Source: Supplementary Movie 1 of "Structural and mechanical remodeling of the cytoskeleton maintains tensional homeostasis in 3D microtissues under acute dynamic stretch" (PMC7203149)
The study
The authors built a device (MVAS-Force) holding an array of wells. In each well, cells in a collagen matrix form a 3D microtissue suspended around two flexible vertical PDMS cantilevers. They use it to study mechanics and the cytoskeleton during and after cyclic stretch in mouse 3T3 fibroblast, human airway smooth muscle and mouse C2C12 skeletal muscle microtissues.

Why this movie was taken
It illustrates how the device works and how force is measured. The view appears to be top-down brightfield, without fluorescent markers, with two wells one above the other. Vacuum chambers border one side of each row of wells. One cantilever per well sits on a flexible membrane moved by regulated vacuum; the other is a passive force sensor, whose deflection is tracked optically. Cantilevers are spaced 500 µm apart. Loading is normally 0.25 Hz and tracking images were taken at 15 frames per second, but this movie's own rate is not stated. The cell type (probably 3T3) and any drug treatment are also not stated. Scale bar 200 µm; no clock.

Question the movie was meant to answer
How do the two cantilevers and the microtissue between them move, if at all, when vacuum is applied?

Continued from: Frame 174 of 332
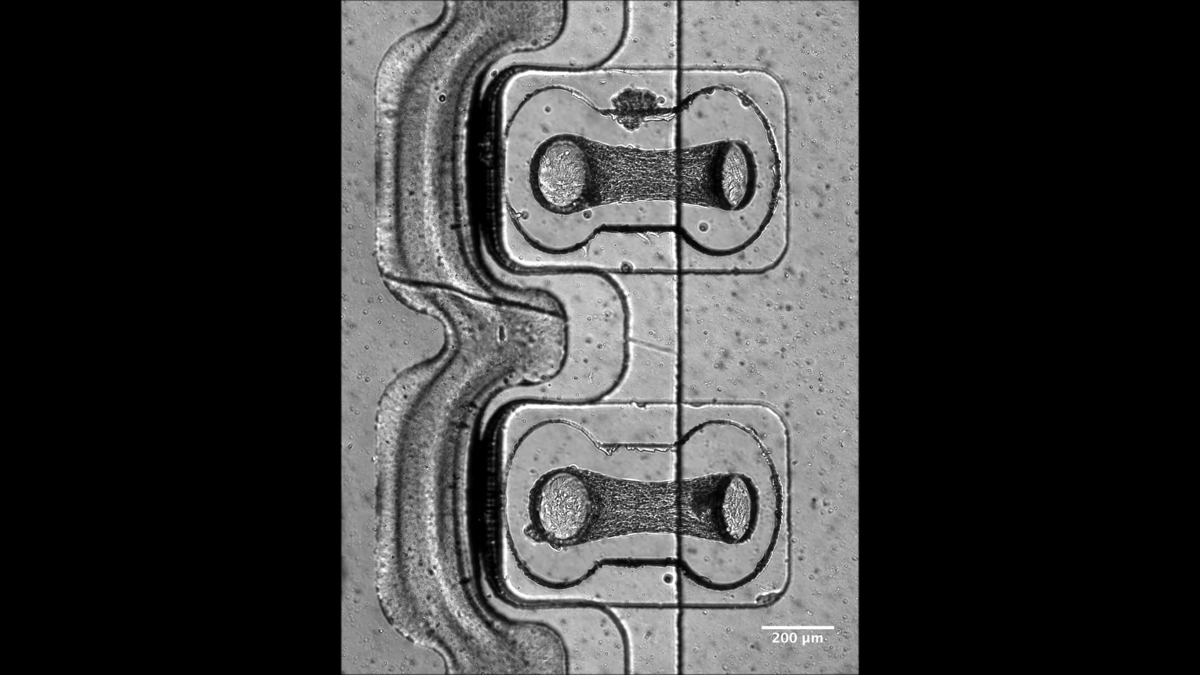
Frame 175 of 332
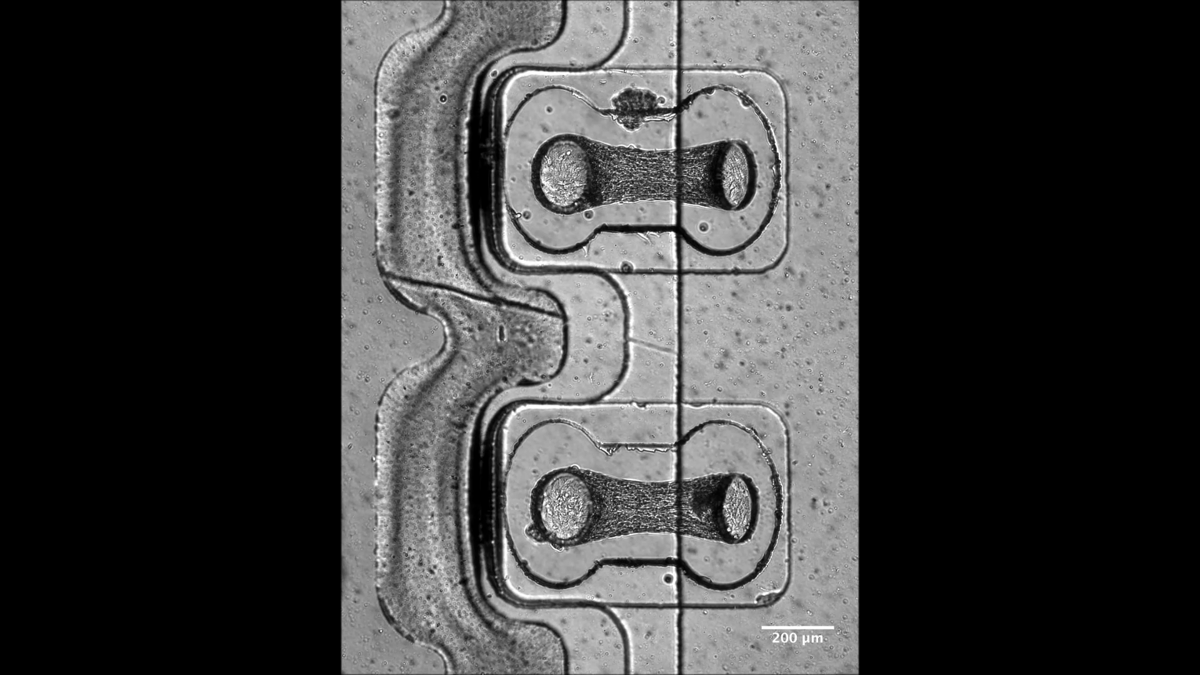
Both microtissues continue to shorten from the second peak, in one quick step as the vacuum eases. The driven cantilevers move about 5 µm away from the chamber between these two frames, and the chamber wall becomes less bowed. The wall and particles near the driven cantilever shift the same way, so the supporting membrane is returning and carrying the cantilever with it; contraction bending the post would not, by itself, move these surroundings.

The sensor tops spring outward by about 2 µm while particles beside them move well under 1 µm. About half of the returned movement is thus a fall in tissue force and half is tissue shortening, roughly 0.5%. Stretched collagen and actin networks probably recoil, while resting actomyosin tension helps keep the bands taut. Both bands stay straight and attached, with no visible slack. A single step cannot separate elastic recoil from slower relaxation, because the sensors and the membrane move in the same frame.

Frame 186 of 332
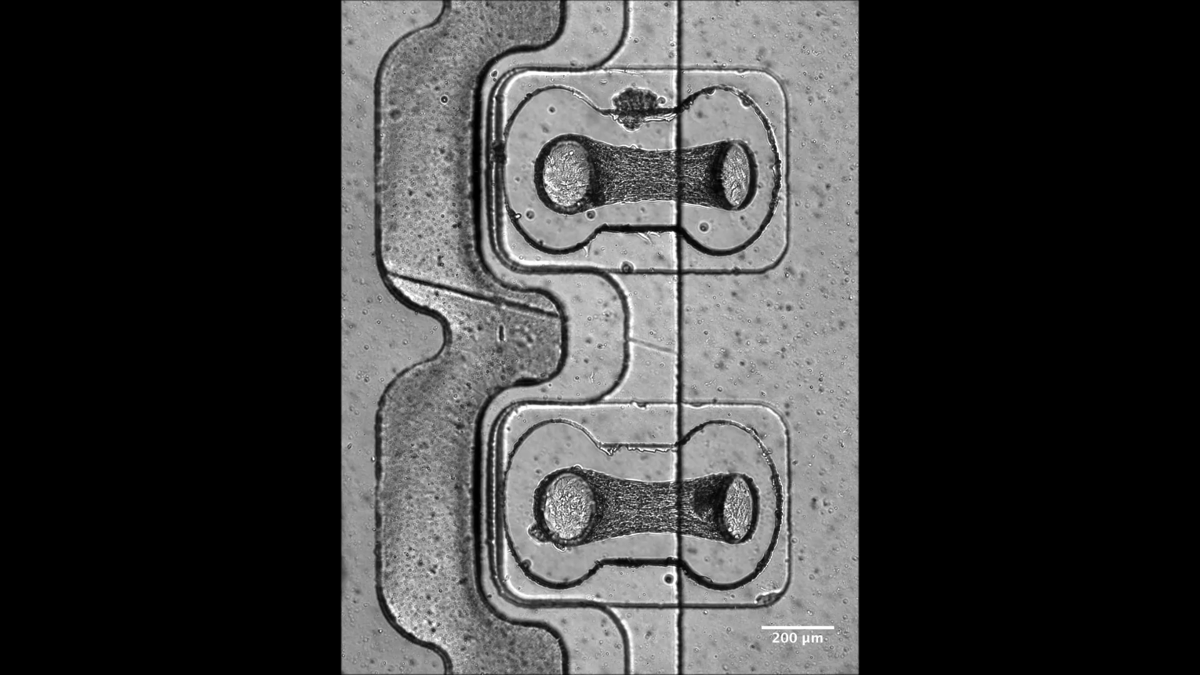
Both microtissues give back another part of their second stretch, shortening by about 4 µm, or 1%, as the vacuum eases. The driven cantilever tops move about 8 µm away from the chamber, about 5 µm by frame 181 and the rest more slowly. The bowed wall sharpens over the same period, and particles beside the driven cantilevers move with them, so the relaxing membrane again sets the pace.

The sensor tops spring outward by about 3–4 µm, so tension falls almost to its starting level while the tissues are still about 9 µm longer than at the start. As in the first cycle, the tissue carries much less force at this length than it did on the way up. The bands remain straight, with smooth waists, probably because collagen and actin networks recoil and the remaining actomyosin tension takes up the length.

Sensor and driven positions now nearly match those just before frame 75 in the first unloading. Two cycles have therefore followed almost the same unloading path, which argues against lasting elongation, slippage or large progressive softening.

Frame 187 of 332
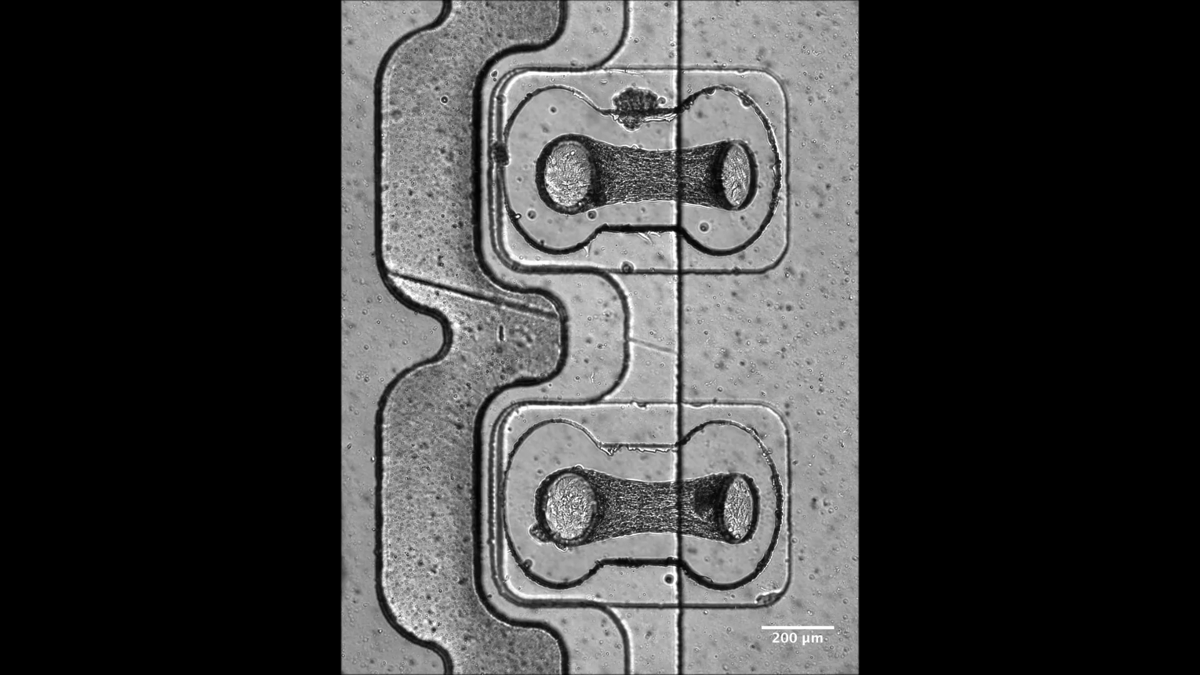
Both microtissues give back another small part of their second stretch in a single quick step. The driven cantilever tops move about 3–4 µm away from the vacuum chamber, and particles beside them move almost as far, so the membrane under the cantilever is carrying it back. The chamber's outer wall changes at the same instant from faint and shaded to a sharp, dark outline. Similar steps have occurred at many stages of bowing, with wall, floor, cantilevers and sensors all moving together. They therefore probably come from the drive or from uneven frame timing, not from the tissue yielding or contracting.

The sensor tops spring outward by about 1 µm, slightly past their position in the first frame, so tension is now a little below its starting level. The tissues shorten by about 2.5 µm, or 0.5%, and remain about 6 µm longer than at the start. Both wells now closely match frame 75 in length and sensor position, so the unloading path repeats. Both bands stay straight even through this abrupt shortening, probably because stretched collagen and actin recoil and residual actomyosin tension leaves no visible slack.

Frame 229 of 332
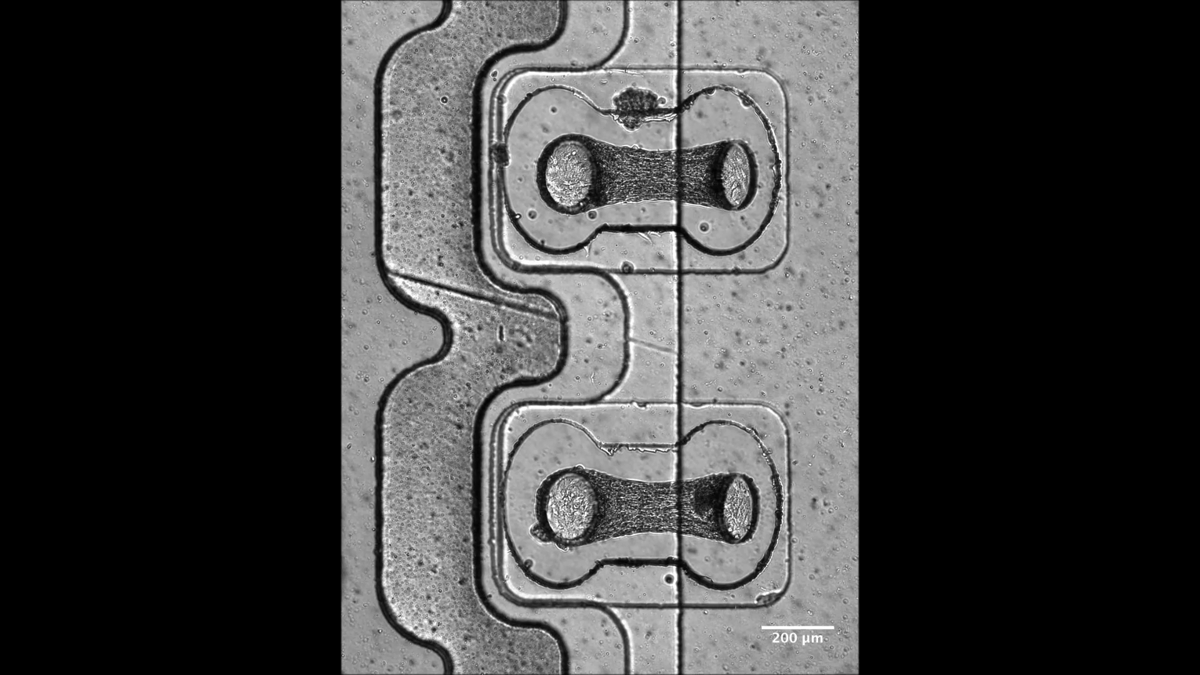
Both microtissues finish unloading from the second stretch, pass through their shortest length, and begin a third. The driven cantilevers move a further 8 µm away from the vacuum chamber by about frames 208–213, then creep back nearly 5 µm by frame 229 as the chamber wall becomes shaded. The trough follows the first by about 113 frames, so the tissues are following a roughly regular drive.

The sensor tops spring outward by about 2 µm to the same limit as in the first trough, about 2.5 µm beyond their position in frame 1 although the tissues are back at their first-frame length. Tension thus undershoots its starting level by the same amount after each stretch. The sensors then begin to be drawn inward from about frame 214, while tissue length is still almost unchanged, again suggesting early recovery of tension. Actomyosin pull and passive viscoelastic recovery could both contribute.

The bands stay straight and attached throughout, so two cycles have left no visible slack or lasting elongation. The repeated undershoot points to a reversible loss of tension rather than accumulating damage.

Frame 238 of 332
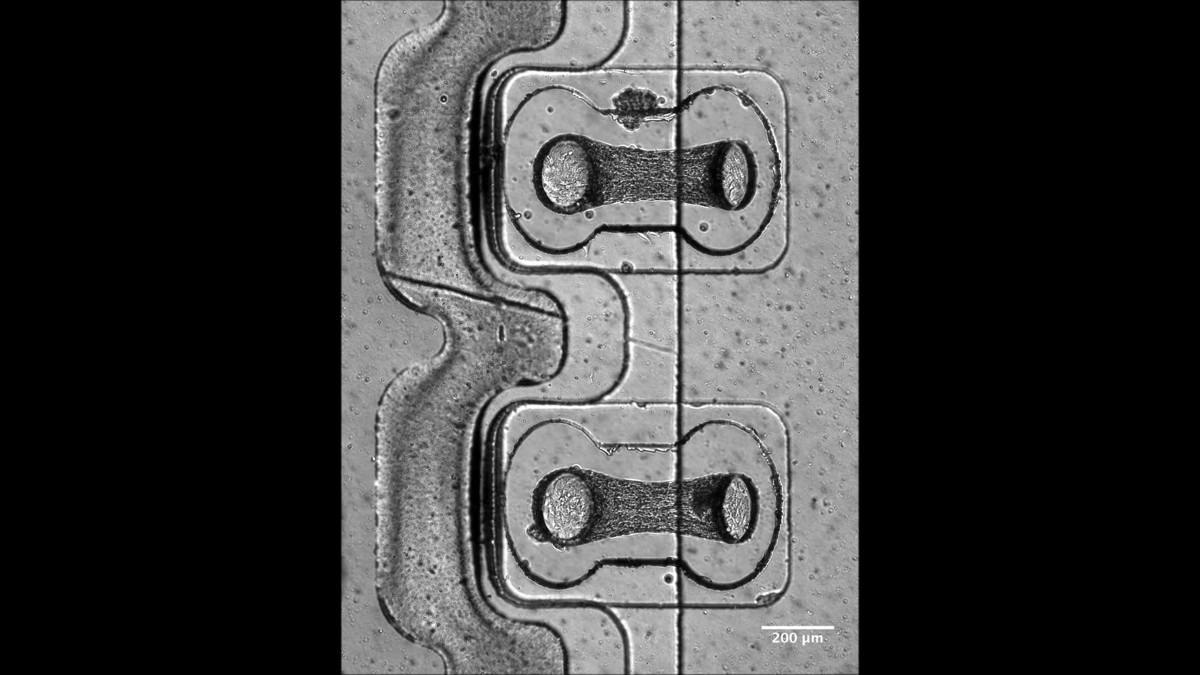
Both microtissues are in the early part of their third stretch, and tension is rising with length. The driven cantilever tops move about 1 µm by frame 232, then advance with the darkening chamber wall, ending about 10 µm nearer the vacuum chamber by frame 238. Particles beside them move almost as far, so the membrane is carrying the cantilevers. Most of the advance comes in two steps, at about frames 235 and 238, in which sensors and floor move too; the drive or frame timing therefore probably sets them rather than tissue yielding.

The sensor tops follow by about 5 µm, leaving about 4–5 µm of tissue lengthening, or 1%. About half of the imposed movement thus appears as added force on the sensors. Aligned collagen and attached actin networks are probably being strained on top of resting actomyosin tension. At a given tissue length the sensors are bent about as far as during the second loading, so any softening after the first cycle has not visibly continued. Both bands start straight and keep their waists and attachments.

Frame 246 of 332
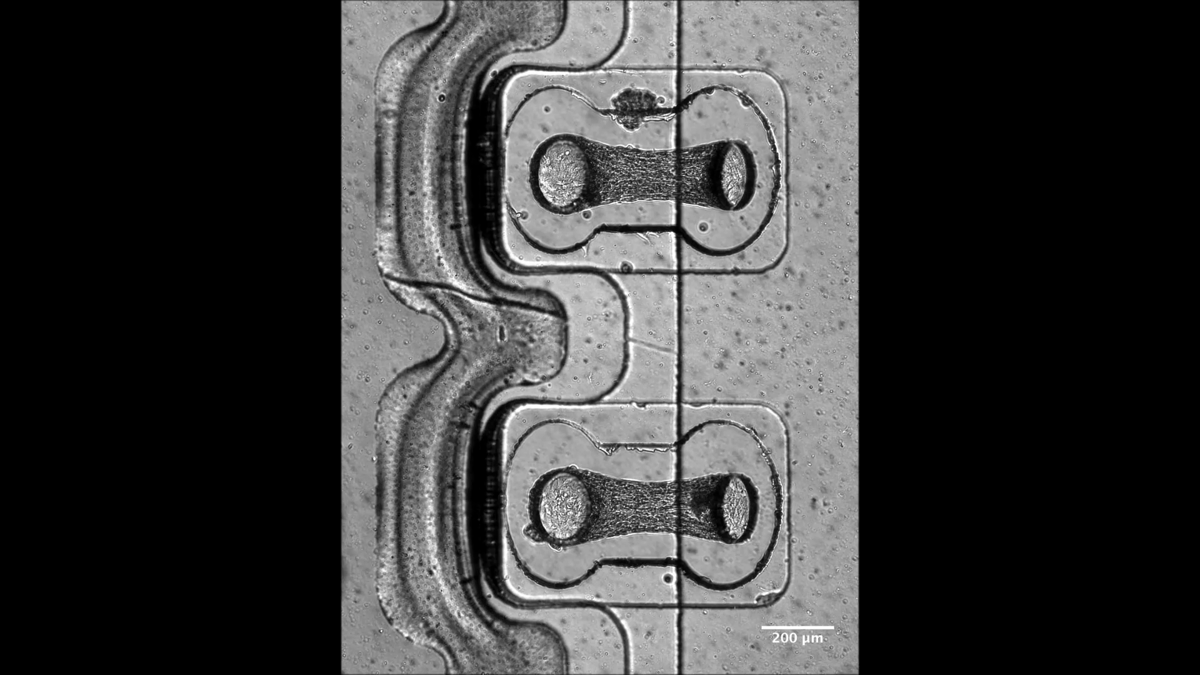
Both microtissues are carried further into their third stretch, first slowly and then in a quick step. The driven cantilever tops creep about 4 µm toward the vacuum chamber by frame 244 and then jump 5 µm by frame 246, about 9 µm in all. Particles beside them move most of that distance, and the chamber wall bows abruptly at the same frame. The membrane, or the movie's frame timing, therefore probably sets this pace, rather than the tissues yielding.

The sensor tops follow by about 4 µm, more than half of it in the same jump, so each tissue lengthens by about 5 µm, or 1%. Had the tissue yielded, the sensors would have sprung back; instead they are pulled further inward, so tension rises through the fast step. Aligned collagen and attached actin networks are probably being strained further, above the resting actomyosin pull. The waists and attachments remain intact.

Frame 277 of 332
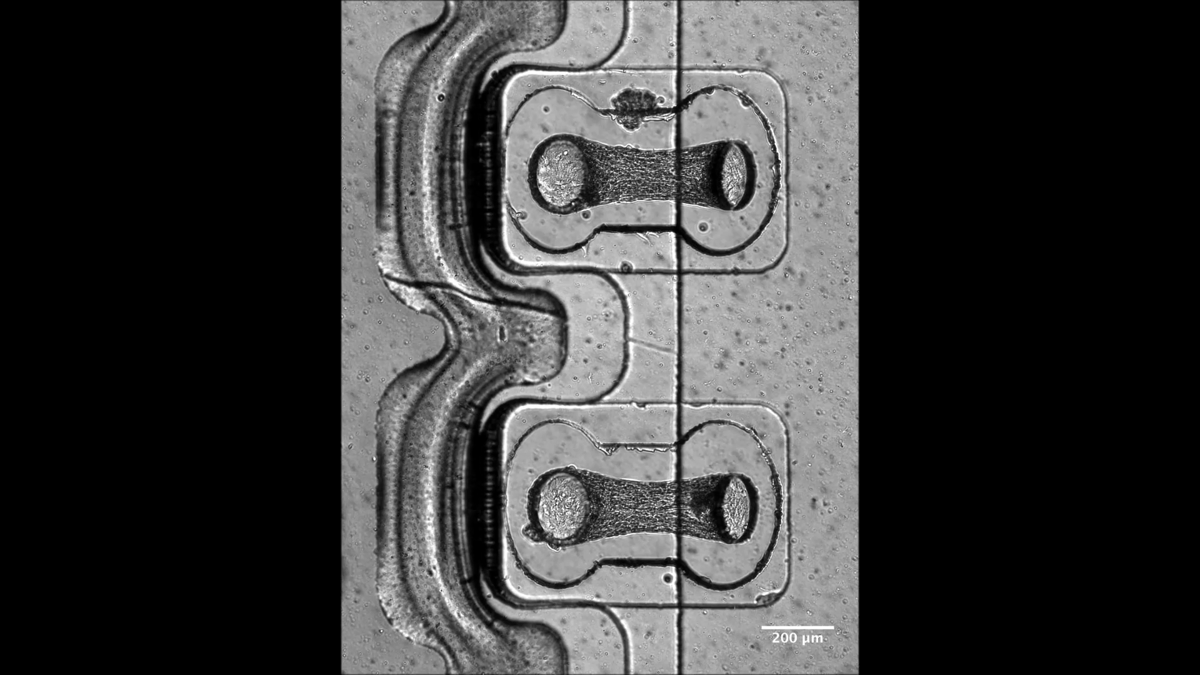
Both microtissues reach their third stretch peak and begin to shorten again, and the sensors once more turn back first. The driven cantilevers move about 9 µm beyond frame 246, turn around near frames 262–265, and are still about 5 µm beyond that earlier position by frame 277. The peak comes about 105 frames after the second, so the drive is roughly regular in movie frames.

The sensor tops bend about 3 µm further, to about 12–13 µm from their start near frames 255–266, and then spring back while the tissues remain at maximum length until about frame 274. By frame 277 the tissues are 5 µm longer than at frame 246, but the sensors are slightly less bent. Tension is therefore relaxing before the stretch is released, as in both earlier cycles.

Tissue and sensor share the imposed movement, about 60% to the tissue and 40% to the sensor. Peak sensor bend matches the second peak to within a few tenths of a micrometre at nearly the same length, so stiffness at the peak has not visibly declined. The internal dissipation probably lies in actin networks, crosslinks and collagen, without visible tearing or slippage.

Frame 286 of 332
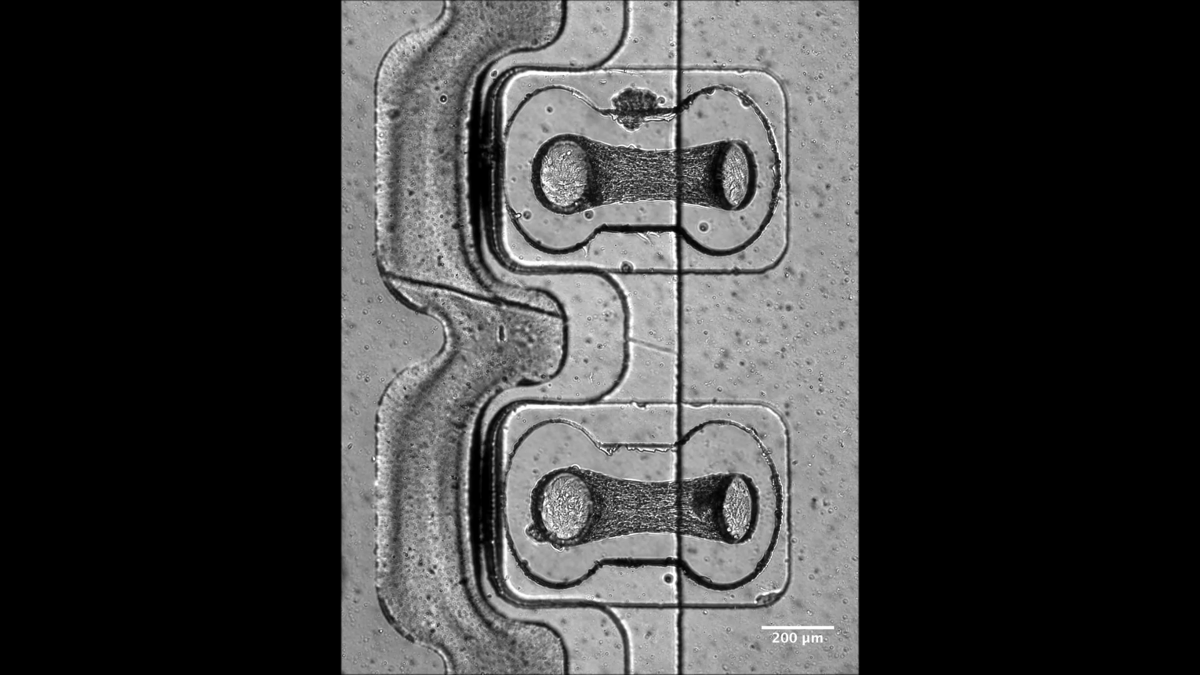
Both microtissues unload from the third stretch, and more of the returned movement appears as falling tension than as shortening. The driven cantilever tops move about 9 µm away from the vacuum chamber, with the largest step near frame 279, while the bowed chamber wall flattens on the same schedule. Particles beside the driven cantilevers shift most of that distance and those beside the sensors only about 1 µm, so the returning membrane sets the pace.

The sensor tops spring outward by about 5 µm and the tissues shorten by about 4 µm, or just under 1%. Early in unloading, tension thus drops quickly while the tissue stays long: about 13 µm above its starting length now, with the sensors only about 3–4 µm inward of their start. During loading, the same length carried roughly three times that sensor displacement. Stretched collagen and actin networks probably recoil and relax, with resting actomyosin tension keeping the bands straight and free of visible slack. Their waists and attachments look unchanged.

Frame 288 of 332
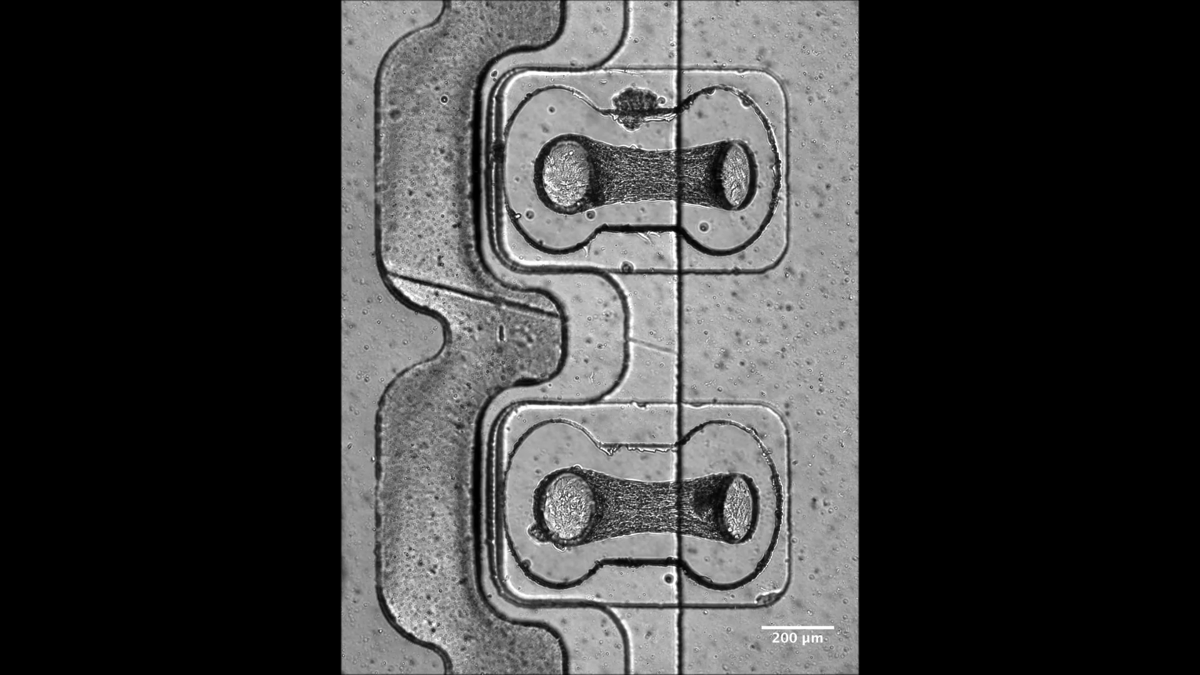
Both microtissues shorten by about another 3–4 µm, just under 1%, as the third stretch is released. Within two frames the driven cantilever tops move about 6 µm away from the vacuum chamber, and particles beside them move about as far, so the membrane is carrying the posts back. The chamber's shaded outer wall begins to sharpen and the dark bowed region beside each well narrows. The driven posts now stand where they did around frames 73 and 184, so successive unloadings are about 104–111 frames apart and the cycle is only approximately regular in movie frames.

The sensor tops spring outward by nearly 3 µm, to within 1 µm of their starting position, so tension has fallen almost to its initial level. The tissues are still about 9 µm longer than at the start, the same combination of length and low tension as at this stage of the earlier cycles. Collagen and strained actin probably recoil, while the remaining actomyosin tension helps keep the bands straight and without visible slack. Their waists and attachments are unchanged.

